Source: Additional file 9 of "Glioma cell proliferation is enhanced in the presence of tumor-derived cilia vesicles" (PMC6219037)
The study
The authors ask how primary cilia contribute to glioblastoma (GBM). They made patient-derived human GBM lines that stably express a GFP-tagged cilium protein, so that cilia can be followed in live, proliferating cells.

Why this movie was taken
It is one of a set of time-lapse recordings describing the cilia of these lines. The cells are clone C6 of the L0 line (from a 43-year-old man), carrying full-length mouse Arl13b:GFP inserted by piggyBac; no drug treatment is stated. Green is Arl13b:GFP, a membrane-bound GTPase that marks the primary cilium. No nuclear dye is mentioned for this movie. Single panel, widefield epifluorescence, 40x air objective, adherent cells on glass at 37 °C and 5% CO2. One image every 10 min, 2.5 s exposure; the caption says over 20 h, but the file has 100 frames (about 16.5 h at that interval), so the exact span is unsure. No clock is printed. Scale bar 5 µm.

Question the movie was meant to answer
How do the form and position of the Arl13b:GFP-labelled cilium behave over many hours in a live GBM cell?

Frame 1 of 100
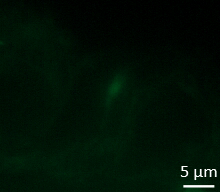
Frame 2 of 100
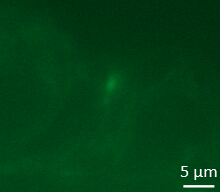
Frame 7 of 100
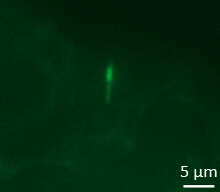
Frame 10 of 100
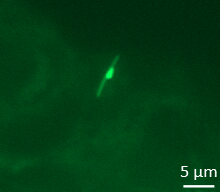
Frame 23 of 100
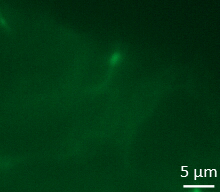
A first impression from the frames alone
A bright ciliary swelling changes place repeatedly along the shaft before settling at one end. Seen: the bright segment is at one end in frame 7, partway along with thin shaft on both sides in frames 9–10, at the end in frame 12, partway in 15 and 17, then at the end in 20. Frame 15 also shows a small dim bead at the far end of the extension. Total length stays broadly similar from frame 10, so the swelling seems to change place on a pre-existing cilium. Established: ciliary swellings can travel in fibroblasts, and Arl13b overexpression can alter cilia. Inference: a mobile membrane varicosity or cargo mass shuttles, then becomes trapped at the tip as the later bulb. A bent cilium seen partly end-on, or two overlapping cilia, could imitate this.

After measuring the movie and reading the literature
Swelling changes place along a cilium before shedding
In one live brain-tumour cell, a bright swelling on the cilium changed place along the shaft for about two hours, then stayed at the end and separated hours later; a second cell line recording shows the changing place but not the shedding.

What is not settled comes first. There is no 3D stack, axoneme marker or fast imaging, so a membrane swelling cannot be told for certain from a moving fold, nor sliding from collapse and re-formation. The intensity test that could be run was mixed.

A primary cilium is a thin membrane-covered rod. In this GBM cell its membrane marker, Arl13b:GFP, shows a bright spindle on a thin shaft. The first reader said the spindle changes place before becoming the end bulb. It does. Measured from the lower end it lies at 4.0 um in frame 9, 6.7 in 12, 3.5 in 13, 5.3 in 14, 3.7 in 16, 6.5 in 18 and 7.5 in 20, and this holds over a three-fold range of thresholds. Thin shaft lies on both sides in frames 9, 10 and 13-17. Those frames are sharp.

A rigid tilt would keep the fractional position, which goes 0.79, 0.49, 0.70. Opening a folded end should leave the lower shaft alone; instead the lower shaft shortens in 3 of 3 steps in which the upper shaft grows by about 1 um or more. But the swelling dims by 21-23% in two of those three steps, as unfolding predicts, and a side bump, a hooked second cilium and a V-shaped tip in file 5 keep folding alive at about 30%. A mobile swelling is the better reading at about 60%.

Later the mass stays at one end, rounds up and separates near frames 70-75. That it is the same object is inferred across blurred frames 21-25.

In file 13, same clone, one cilium alternates between about 0.8 and 0.3-0.4 of its length. It does not settle for good or shed in the frames viewed. In files 6, 7 and 10 the bulb starts at the tip, and in file 5 a bright distal segment compacts there. So change of place is seen in 2 cilia of one overexpressing clone, and leads to shedding in 1 of 5 tip-release movies viewed. A role in shedding is not shown.

The paper reports the shedding, not the movement: no matching word, and Figs. 3, 4 and 5 do not show it. The nearest paper opened, PMC8789910, has induced swellings before tip release; PMC11724091 has bulges along mutant cilia. What is left as new is the two-way change of place. Arl13b overexpression, which the authors say promotes ciliary membrane growth, may contribute; that is untested.

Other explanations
1. Surplus distal extension or membrane that folds, coils or hairpins over the shaft and unfolds; about 30%. For: swelling dims 21-23% in 2 of 3 unfolding-like steps and brightens 27% at one refolding-like step; side bump in frame 16; hooked or ring-like end in the second cilium; V-shaped tip in file 5 frame 53. Against: lower shaft shortens in 3 of 3 steps; total gains only 0.4 and 0.2 um for upper-shaft gains of 1.0 and 1.6 um, and falls 1.3 um at 12-13. A Z-fold that itself travels is not excluded. 2. Tilt or bend seen end-on, about 4%: rigid tilt keeps fractional position, which went 0.79 to 0.49 to 0.70; both flanks stay sharp. A mixed bend is not wholly excluded. 3. Two overlapping cilia, about 3%: overlap should only double brightness, and a single shaft remains later. 4. Focus, drift, saturation or threshold, about 3%: frames 8-20 sharp, position stable to threshold. 5. Collapse and re-formation at different points: a variant of the main reading, not separable at 10 min.

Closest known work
Nearest opened: PMC8789910 (passages): raising ciliary PIP2 in live NIH3T3 cells gives ciliary swellings, then often a vesicle leaves the tip. Same: swelling before tip release. Differs: induced; no two-way movement in the passages read. PMC11724091 (passages): BBSome-deficient RPE1 cilia with bulges at the tip, and along the axoneme when CDC42 is inhibited; linked to actin-dependent ectocytosis; no moving bulge in the passages read. PMC6699714 (word search, no match). PMC3736543 (abstract only): single receptors diffuse in cilia, molecular scale. Left as new: two-way change of place of a micrometre-scale swelling, 2 cilia of one clone. From memory only, untested: mobile swellings in fibroblast or synoviocyte cilia. Title and abstract searches would miss body text, so novelty is not established.

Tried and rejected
My earlier statement that swelling signal does not fall when the thin part appears is withdrawn: it rested on one step; 2 of 3 steps fall. Also rejected: near-constant length as a strong claim (it rises slowly); the anticorrelation p-value (lengths sum to a near-constant total); trace values at frames 22-23; a check distal peaks for frames 8, 11, 12, 18 (sample the swelling) and shaft values for frames 29, 34 (straight chord on a curved shaft). Second cilium in the main movie kept as weak support only. File 7 has a bright spot at the upper end early and at the lower end late; not counted, since the paper reports the tip shed in between.

